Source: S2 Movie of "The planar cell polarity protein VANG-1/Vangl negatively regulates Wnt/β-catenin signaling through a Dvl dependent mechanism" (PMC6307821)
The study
The authors ask whether the planar cell polarity protein VANG-1 (the Vangl ortholog) affects canonical Wnt signaling, using the Q neuroblasts, QL and QR, and their descendants, which migrate along the anteroposterior axis of C. elegans larvae, as a readout.

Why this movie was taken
It shows a living sfrp-1(gk554); vang-1(tm1422) double mutant, to be compared with wild type in S1 Movie. sfrp-1 encodes a secreted Frizzled-related protein that binds Wnt ligands. The heIs63 transgene puts GFP on the plasma membrane and in the nucleus of QR, its daughters QR.a (anterior) and QR.p (posterior), and the seam (V) cells. Larvae were synchronized 4–5 h after hatching and immobilized with polystyrene beads on agarose; confocal stacks (0.5 µm steps) were taken. Single panel, anterior left; V3, V4, QR and V5 are labelled in the first frame. Stated conditions: one image every 15 min for 7 h, played at 2 frames per second; the file has 24 frames and no printed clock or scale bar.

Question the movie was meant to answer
How do QR and its descendants behave over time, and where are they relative to the seam cells, when both genes are mutant?

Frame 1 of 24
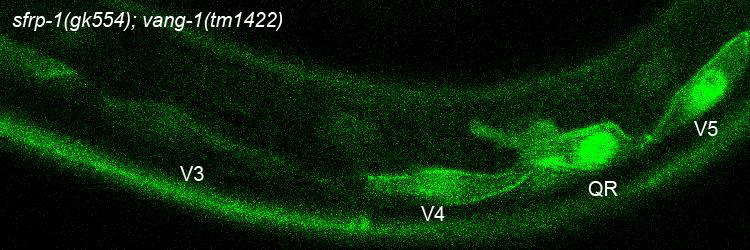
QR, the right Q neuroblast, is still undivided and is already polarized toward the head. Its GFP-filled nucleus lies in the rear of the cell between V4 and V5, while its front spreads into a broad, lobed protrusion above the posterior end of V4, with one finger-like extension reaching farther forward. This looks like the leading edge of a cell starting to migrate, although one frame cannot show movement. V4 and V5 taper toward the Q cell, and V5's thin tip nearly meets QR's rear. V3 is fainter, perhaps because it lies out of the focal plane, and gives a landmark farther anterior.

In wild type, QR moves over V4 and divides into QR.a and QR.p, whose descendants continue forward. Its left counterpart, QL, moves back over V5, and its response to the posterior Wnt EGL-20 through β-catenin turns on the Hox gene mab-5, which keeps its descendants posterior. QR normally stays below the threshold for that response.

This larva lacks normal function of SFRP-1, a secreted Wnt-binding protein, and of VANG-1. The test is whether the QR lineage still goes forward or stalls or turns back, as might be expected if Wnt/β-catenin signaling rises. At this stage, the double mutant has not prevented QR from polarizing anteriorly.

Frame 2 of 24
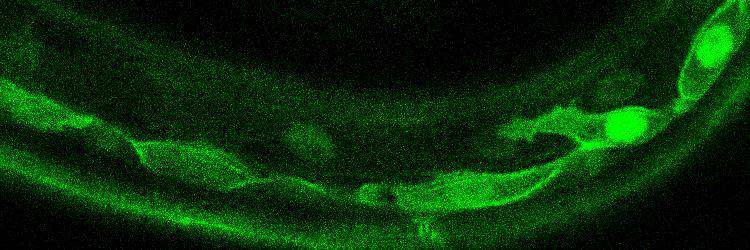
QR keeps its anterior polarity but has not yet moved its cell body forward. Its nucleus, still single and rounded, stays about as far behind V4's as before; most of the apparent displacement is shared with V4, so the larva probably shifted. Meanwhile the front is being remodeled: the lone finger and lobes are now a longer, ragged arm reaching forward above V4's posterior end. Its overall reach from the nucleus is similar, so this is shape turnover more than clear advance, probably driven by actin assembly and retraction at the leading edge.

V4's posterior process now reaches closer to QR's body, running beneath the protrusion, and V5's anterior end looks fuller, with a blunt foot at QR's rear. The seam cells may be extending toward each other around QR, although a change of focal plane could contribute. V3 is now sharply outlined, supporting the earlier idea that it was out of focus. So far the double mutant shows no posterior reversal.

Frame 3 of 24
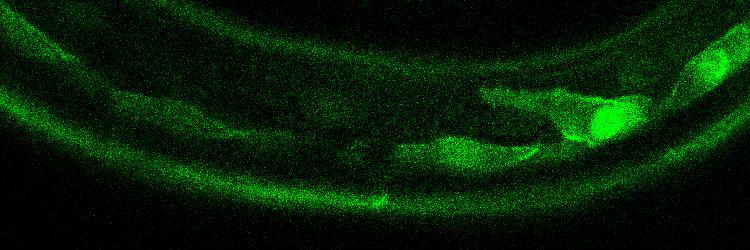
QR is still reshaping its front rather than carrying its body forward. The ragged arm is now a smoother, tapering wedge with a broad base that merges into the cell body, as if the separate lobes were consolidated into one anterior lamella, probably by continued actin turnover. The arm's tip keeps almost the same reach from QR's nucleus and the same position just behind V4's nucleus. QR's single, rounded nucleus also keeps nearly its earlier spacing from V4 and V5, so most of the apparent shift is the larva moving or tilting.

QR's rear now looks separated from V5's tip, perhaps because the contact has loosened, but V3 and V4's ends have also dimmed, so a lower focal plane could hide thin contacts. V4's bright posterior process looks shorter, so the earlier suggestion that the seam cells were growing toward each other is not supported. The double mutant QR thus holds its anterior polarity, with no sign yet of division or reversal.

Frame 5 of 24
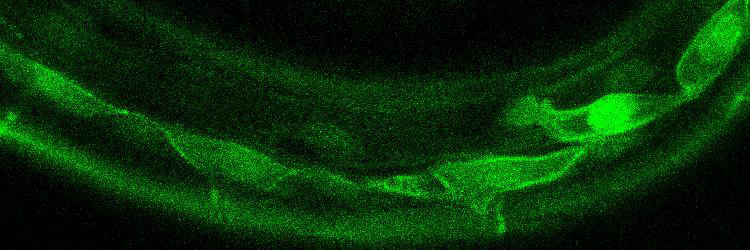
QR remains undivided and polarized toward the head, but its body has started to lengthen around the nucleus. Cytoplasm has filled the base of the front into a broad, membrane-outlined anterior compartment, while the rear is drawn into a taper that reaches V5's tip. This corrects the earlier suggestion that the contact with V5 had loosened: the link was probably out of focus.

The leading edge first kept a forked, forward-reaching tip, then shortened into blunt lobes, consistent with continuing protrusion and retraction. QR's nucleus separated slightly from V5's early on, then the gap held. QR now lies closer to V4, whose posterior end tapers beneath QR's body, but V3 and V4 both shifted backward, so bending or tilting of the larva probably explains much of that approach.

The sharper seam-cell membranes, including a boundary at V4's anterior end, suggest a better focal plane rather than new contacts. Convincing migration over V4 is not yet visible, nor is posterior reversal.

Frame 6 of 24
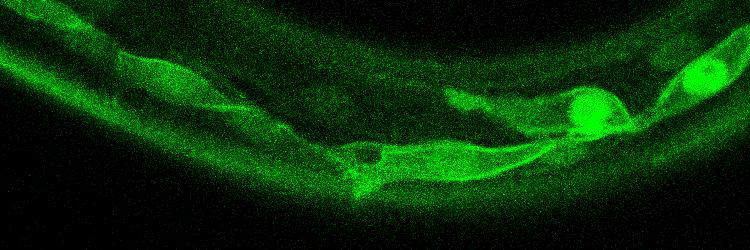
QR re-extends its front: the arm, blunt-tipped a moment ago, is again one long, tapering process with a bulbous tip, reaching over 40% farther from the nucleus. That mostly wins back the reach QR had before the lobes shortened, so it fits another round of protrusion after retraction, probably actin-driven, more than a lasting gain. The change of viewing angle between these images could have exaggerated both the shortening and the recovery. The tip still lies above V4's central body, little farther forward relative to that cell.

The cell body has not followed. QR's single nucleus stays close to V5's and now sits against a rounded rear, where the earlier taper has shortened to a thin contact with V5's tip. The greater distance between QR and V3 is better explained by a change in the larva's bend or tilt than by QR moving backward.

V4 looks longer beneath QR, with a dark pocket at its anterior end; the new viewing angle may account for both. The double mutant still holds its anterior polarity, without division or reversal.

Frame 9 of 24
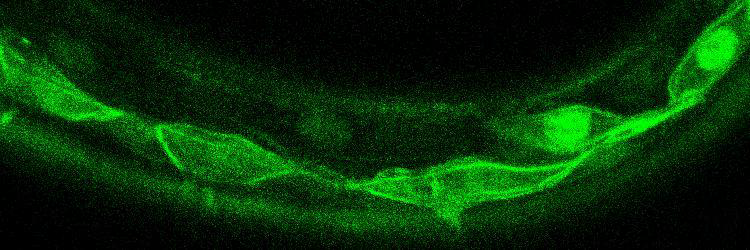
QR's cell body now seems to be following its leading edge. Its single nucleus is almost 40% farther from V5's nucleus and also closer to V3 and V4, mostly in the last step. A uniform shift of the larva would not produce both changes, so some forward nuclear movement over V4 is likely. The larva also tilted or changed depth at that step, so the distance is uncertain.

The front first kept remodeling, from a bulbous arm to a forked, ragged tip. It now looks short and blurred. It may have retracted as the body came forward, but the sharply focused seam membranes suggest that much of it lies outside this plane.

Beneath QR, V4 and V5 are joined by a bright, thin process. In wild type, seam cells restore contact as Q cells move off, so this revives the frame 2 idea that they extend toward each other, though an existing link may simply have come into focus. The double mutant QR remains undivided and anteriorly directed.

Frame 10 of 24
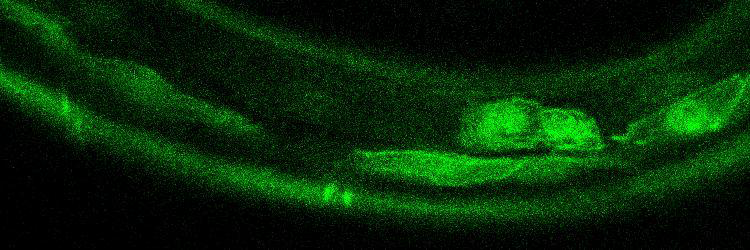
QR has divided along the head-tail axis, giving two daughters pressed together over V4's posterior half. The front cell is QR.a and the rear one QR.p, each outlined by membrane and holding its own GFP-labelled nucleus. One image earlier there was a single intact nucleus, so mitosis was completed between these frames and both daughters have already rebuilt their nuclei. The long front has given way to compact, rounded cells, as expected when a migrating cell rounds up to divide. Frame 9's shortened front may therefore have been the start of that rounding.

QR.a looks slightly larger, though the plane of section could contribute. The pair's midpoint is about as far from V5's nucleus as QR's nucleus was, so division, more than new travel, placed QR.a forward. V5's tip reaches toward QR.p's rear, but the bright V4–V5 link is no longer clear in this dimmer, tilted view.

The double mutant has thus allowed anterior polarization and division over V4. In the wild-type larva of S1 Movie, QR rounds up and divides farther forward, over V4's anterior end, so this QR may have travelled less before dividing, although that compares only two larvae. Whether the daughters continue forward is still open.

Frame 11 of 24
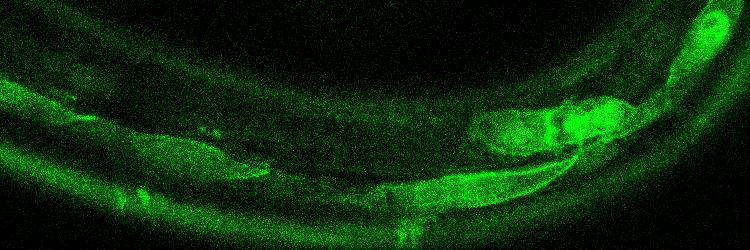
QR.a and QR.p remain pressed together over V4's posterior half, and neither has clearly set off. A sharp, bright band now separates their nuclei, probably the two apposed daughter membranes left after cytokinesis, seen edge-on. This supports a completed division. QR.a holds the front with a blunt, faintly ragged margin and no long leading process. QR.p is brighter and looks longer, partly because membrane-outlined material now extends from its rear.

That material narrows toward V5 and runs beneath QR.p to V4's pointed posterior tip. It is probably V5's anterior process meeting V4 under the daughters, which would strengthen the case for restored seam contact, though part could be QR.p's own tail.

V5's nucleus is farther from QR.p, but also from V4, so the larva's stronger bend explains this better than migration. The daughters keep nearly the same position relative to V4. This may be a normal pause after division, and the double mutant shows neither forward progress nor reversal yet.

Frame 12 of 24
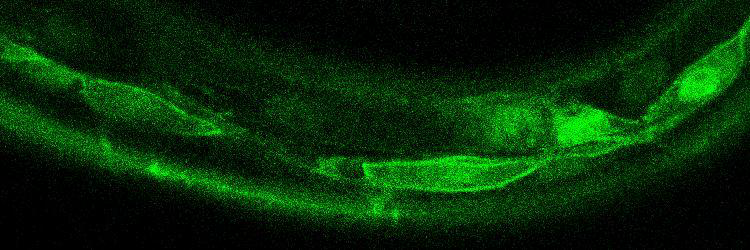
QR.a and QR.p are still pausing over V4's posterior half, and neither has gained ground toward the head. Relative to V4's nucleus, both daughters sit at nearly the same place or very slightly farther back. That small change is within the larva's shift, so I would not read it as reversal. V5's nucleus has come closer to QR.p, but also to V4, so the bend seen earlier has relaxed.

The clearer view resolves the material behind QR.p into two parts. QR.p's own membrane narrows into a short rear tail that reaches V5, while V5's anterior process passes separately beneath QR.p to V4's posterior tip. This strengthens the case that the seam cells are in contact under the daughters.

QR.p holds a compact, bright nucleus. QR.a looks broader and dimmer with no distinct leading process, although this plane favors the seam cells and could miss one. Renewed anterior migration is not yet evident in the double mutant.

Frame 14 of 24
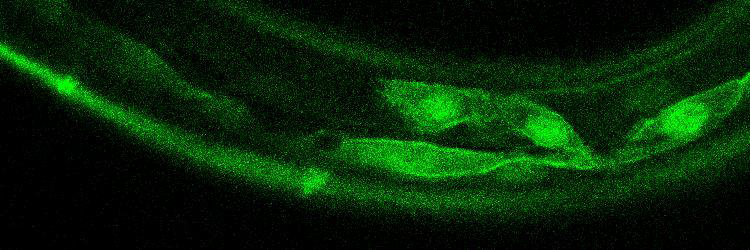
QR.a has broken the post-division pause and is migrating toward the head, pulling ahead of its sister. Most of the gain came in the first half of the interval, when its nucleus moved well forward over V4 while V4 and V5 barely shifted; larval drift explains much of the later movement. The spacing between the daughters' nuclei has grown by about three-quarters. QR.a's front changed from broad and blunt to a forward-tapering wedge reaching farther along V4, probably an actin-driven leading edge.

QR.p has gained little ground but is elongating: it stretches forward toward QR.a, with faint membrane still spanning the gap, while its drawn-out rear reaches the meeting region of V4 and V5. This may be the start of its own migration, with a rear contact not yet released. V4's posterior process appears longer there, though focus or overlapping V5 membrane could contribute.

The double mutant therefore permits renewed anterior movement of QR.a at this stage, and neither daughter has turned back.

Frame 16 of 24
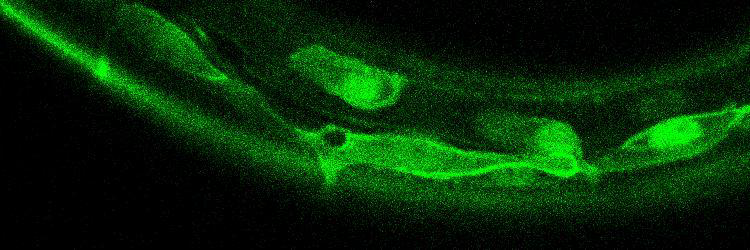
QR.a is migrating steadily toward the head, leaving QR.p well behind. The spacing between their nuclei has grown by about 80% over two similar steps, while V4 and V5 shifted little, so this is real migration. QR.a's nucleus now lies over V4's anterior end, and its broad leading process reaches past it toward V3. The nucleus sits ahead of a rounded, membrane-lined rear, suggesting the cell body is following its front, probably through actin growth ahead and contraction behind.

QR.p stays over V4's posterior tip and has not gained ground. Its drawn-out rear has become rounded, perhaps because that contact was released, though the tail may be out of focus. A dim lobe in front could be an anterior protrusion, but the membrane once spanning to QR.a is no longer visible.

A thin V3–V4 link is now visible, most likely brought into focus. In this double mutant, the sisters are separating because QR.a advances while QR.p lags; clear reversal is not evident.

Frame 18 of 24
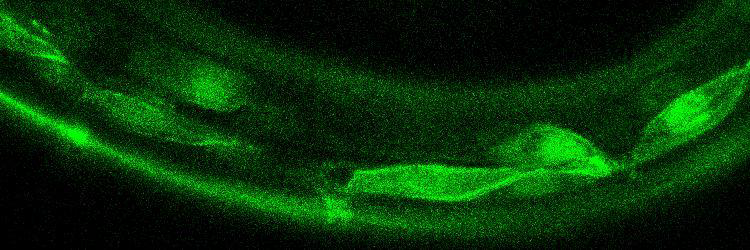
QR.a has left V4 behind and migrated fast toward the head, so its nucleus now lies beside V3's posterior half. It first stretched forward, sending a long, dim front ahead of its rounded rear; the nucleus then made the larger advance. This order fits a leading edge that extends and grips before contraction pulls the body after it. The larva's front also unbent, but QR.a closed on V3 and drew away from V4's anterior end, so migration is real even if its exact distance is not. V2 has probably come into view ahead of V3.

QR.p has not followed: its nucleus keeps nearly the same spacing from V4's front and V5. It has flattened over V4's posterior tip, with a low forward lobe, and its rear again tapers to the V4–V5 junction, so the contact release suggested at frame 16 now looks unlikely. In this double mutant QR.p is stalled rather than reversed; higher Wnt/β-catenin signaling could explain that, but these frames do not test it.

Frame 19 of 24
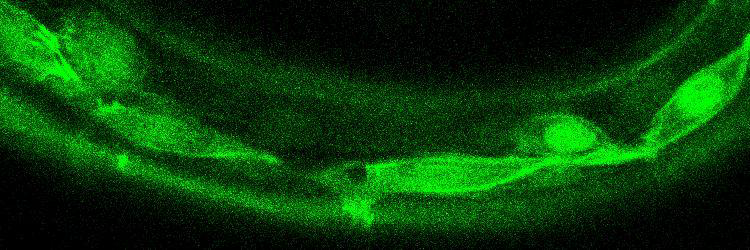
QR.a makes its largest single advance yet: its cell body leaves V3's posterior half and now lies beside V3's anterior end, near the boundary with V2. V3, V4, QR.p and V5 all shift slightly the other way, so larval movement cannot explain this jump. QR.a appears as a broad, dim mass without a sharp nucleus, so it probably lies out of focus, and its exact front is uncertain. Probably the leading edge had already extended and the body was then pulled after it.

QR.p keeps its place over V4's posterior end. Its flattened shape has become more compact around a bright, round nucleus, with a faint lobe in front and a thin taper behind. It may be retracting, perhaps ahead of division, but mitosis is not visible. A continuous process beneath it joins V4 to V5, strengthening the case for seam contact; some of the rear taper noted at frame 18 may have belonged to that process. QR.p's failure to follow still shows lagging, not reversal.

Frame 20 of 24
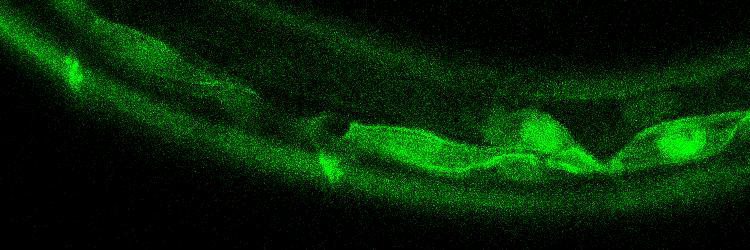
QR.p is still held over V4's posterior end, but its front has probably become active again. A broad, dim lobe now extends from its nucleus toward the head, larger than the faint one at frame 19, and could be an actin-driven protrusion. The compaction I read as possible preparation for division has therefore not continued: QR.p is broader, with a single bright nucleus. The nucleus keeps essentially the same spacing from V4's front and from V5, so the new lobe is not yet carrying the body forward.

Beneath QR.p, the once-continuous seam process now resolves into two bright, arched parts, perhaps V4's posterior end meeting V5's anterior process. Their contact may lie under QR.p, although tilt affects this view.

V3 has shifted with the body so that QR.a's last position falls outside the field; its disappearance says nothing about its migration. The double mutant still shows QR.p lagging, without reversal.

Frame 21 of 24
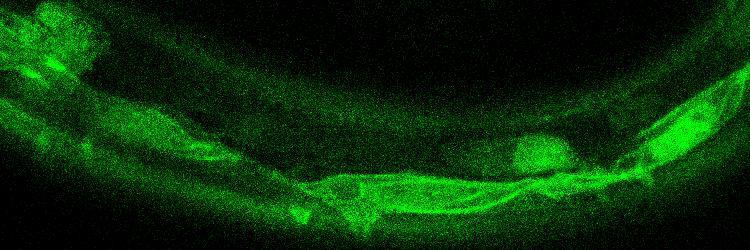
QR.p is still not following its sister. Its nucleus keeps nearly the same spacing from V3, V4 and V5 even though the larva has bent more sharply, so it has neither clearly gained ground nor reversed. The nucleus is single and compact, and a dim, low front still reaches toward the head over V4. This supports a persistent anterior protrusion that is not yet pulling the body along, although its exact length is uncertain at this brightness.

Beneath QR.p, V4's posterior end now runs as a flattened, overlapping process to V5, and a thin link reaches from V4 to V3. The two arches seen at frame 20 were therefore probably parts of one seam contact viewed at another tilt.

The more anterior body is back in the field, and a broad, lobed mass lies just ahead of V3, above bright membrane near the V2–V3 junction. It is probably QR.a, or already its daughters, close to where QR.a was last seen, though V2 may contribute. In the wild-type larva of S1 Movie, QR.a divides about 2 h after QR does, and that much time has passed here, but no division can be resolved. The double mutant's daughters thus remain widely separated, with the QR.a branch probably still far forward.

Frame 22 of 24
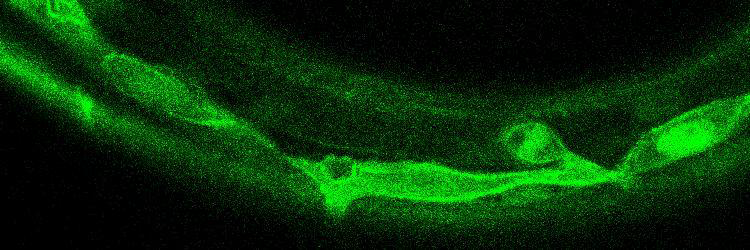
QR.p has become round and compact while staying over V4's posterior end, and it has probably entered mitosis. Its membrane forms a clear ring, and the broad nucleus has narrowed to a bright, oblique band with darker cytoplasm on either side. In the wild-type larva of S1 Movie, QR looks much the same just before it divides: a rounded cell with its labelled chromosomes gathered into a plate. The low anterior front seen at frame 21 is missing, as expected if the cell retracts its protrusion to divide, although the sharper plane may have missed a shallow one.

QR.p's center lies slightly farther from V5 and slightly nearer V4's anterior end, while V4–V5 spacing barely changes. That leaves room for a small forward shift, well under one cell length and possibly due to rounding alone. A bright, triangular membrane process joins QR.p's rear to the V4–V5 junction, probably its retained tail, though V5 may contribute.

V3 has shifted so that the mass taken for QR.a is mostly outside the field, leaving its fate unknown. QR.p is still lagging in this double mutant, not reversing.

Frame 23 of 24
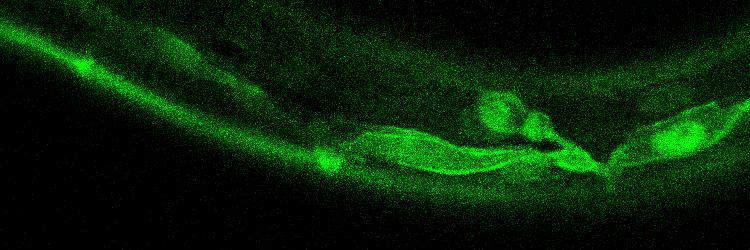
QR.p has almost certainly divided while still over V4's posterior end. Its single rounded body is replaced by two adjoining bodies: a larger anterior cell with its own GFP-labelled nucleus and a smaller, rounded posterior one. This confirms frame 22's rounding as the lead-in to division. In wild type, QR.p divides unequally into a larger anterior QR.pa, which goes on to make neurons, and a smaller posterior QR.pp, which dies [PMC11125515]. The sizes and order here fit that pattern, and the wild-type larva of S1 Movie shows the same large-front, small-rear pair, but over V2. Asymmetric division thus appears intact in this double mutant, although a swollen part of QR.p's tail could mimic the smaller cell.

The larger nucleus lies farther forward than QR.p's did, but the pair's midpoint is only slightly farther from the V4–V5 junction, so division explains this better than migration. A thin process still ties the smaller body to that junction, where the seam cells meet. QR.p divided 13 images after QR, compared with 11 in the S1 larva, so the cell cycle ran on at a similar, perhaps slightly slower, pace although QR.p had not followed QR.a. Its descendants lie posterior through lack of advance rather than reversal.

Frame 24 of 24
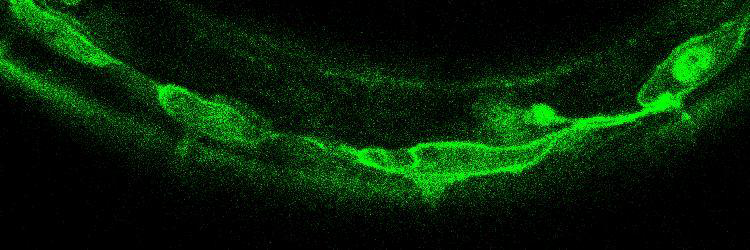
QR.p's two descendants now look like distinct cells, strengthening the case for an unequal division. The smaller posterior body, probably QR.pp, is a smooth, intensely bright sphere, while the larger anterior one, probably QR.pa, is broad and dim, likely out of focus. QR.pp is fated to die in wild type [PMC11125515], but its compact brightness is not by itself a sign of death: in the wild-type larva of S1 Movie the small daughter is already round and bright when first seen and persists for more than an hour. No engulfment or loss is visible here. A thin tail still ties QR.pp to the seam cells.

V4 and V5 remain joined behind the pair by a long, bright process that reaches under V5's anterior end. Its sudden length probably owes more to the new tilt than to growth. QR.pa is only slightly closer to V4's front, too little to show migration.

The movie thus ends with the QR.p lineage still over posterior V4. QR.a moved far forward past V3, but neither it nor its descendants can be identified here. In this double mutant, QR.p lagged without visibly reversing; whether raised Wnt/β-catenin signaling caused this is not tested here.

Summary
Q neuroblasts migrate by extending a leading edge, moving the cell body after it, and rounding up to divide. At 15 min per image, the 24 frames span about 5 h 45 min, less than the stated 7 h, so times are approximate. QR was already polarized toward the head at 0 h. It repeatedly extended and retracted its front, probably through actin turnover, and its nucleus likely moved forward by 2 h. By 2 h 15 min it had divided into QR.a and QR.p over posterior V4.

After a pause of about 30 min, the sisters behaved differently. QR.a advanced from about 3 h, reached V3 by 4 h 15 min and V3's anterior end by about 4 h 30 min. QR.p changed shape, with intermittent dim anterior lobes, but stayed over posterior V4, its rear drawn toward the V4–V5 junction. Its nucleus crept forward by only about one nuclear width between 4 h and 5 h 15 min, when it rounded up with a plate-like nucleus. By 5 h 30 min it had almost certainly divided unequally, leaving a larger anterior and a smaller posterior cell. V4 and V5 probably made contact beneath the lineage.

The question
In this double mutant, QR polarizes forward and divides over posterior V4 (frames 1–10). QR.a then migrates past V4 to V3's anterior end (frames 13–19), whereas QR.p lags over posterior V4 and its probable daughters remain there (frames 13–24). The lineage therefore splits, with no clear reversal. In the wild-type larva of S1 Movie, QR divides over V4's anterior end, both daughters set off within about 30 min and pass V3, and QR.p divides over V2. QR.p's failure to travel is thus the main difference, and QR's more posterior division may be another.

The movie answers the question partly. QR.p's lag is clear, but QR.a's last position is dim and partly outside the field, its division was not seen, and final positions lie beyond the movie. One larva of each genotype cannot show how often this happens, which mutation contributes, or whether raised Wnt/β-catenin signaling is responsible. QR's early polarity may be a poor readout of Wnt in any case, since the direction of initial Q migration was normal in the Wnt mutants tested [PMC4749177].

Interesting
1. QR.p probably divided unequally without migrating (frames 22–24), 13 images after QR compared with 11 in S1, so division timing and size asymmetry may depend little on position. Confidence: moderate to high for the division, because a swollen tail could mimic the small cell; low for the timing, from one larva each. Test: image a membrane and histone reporter at 2–3 min intervals, with an apoptosis marker to follow the presumed QR.pp.

2. Sisters sharing a genotype behaved differently. QR.p stayed put much as wild-type QL.p does, while QR.a went forward; with a mab-5 gain-of-function, by contrast, neither QR daughter migrates anteriorly and QR.a later moves back over QR.p [PMC4749177]. Perhaps only QR.p crossed a Wnt threshold and expressed mab-5, or the sisters differ in motility machinery. Confidence: high for the difference in this animal, low for the cause. Test: count mab-5 transcripts by smFISH in each daughter, and ask whether removing mab-5 or bar-1 restores QR.p movement.

3. QR.p formed dim lobes with little advance, its rear drawn toward the V4–V5 junction (frames 14–24). Adhesion there might hold it back, or the cell may simply lack traction. Confidence: low, because V5 membrane overlaps the tail. Test: label Q and seam membranes separately, image F-actin, and cut the tail by laser.

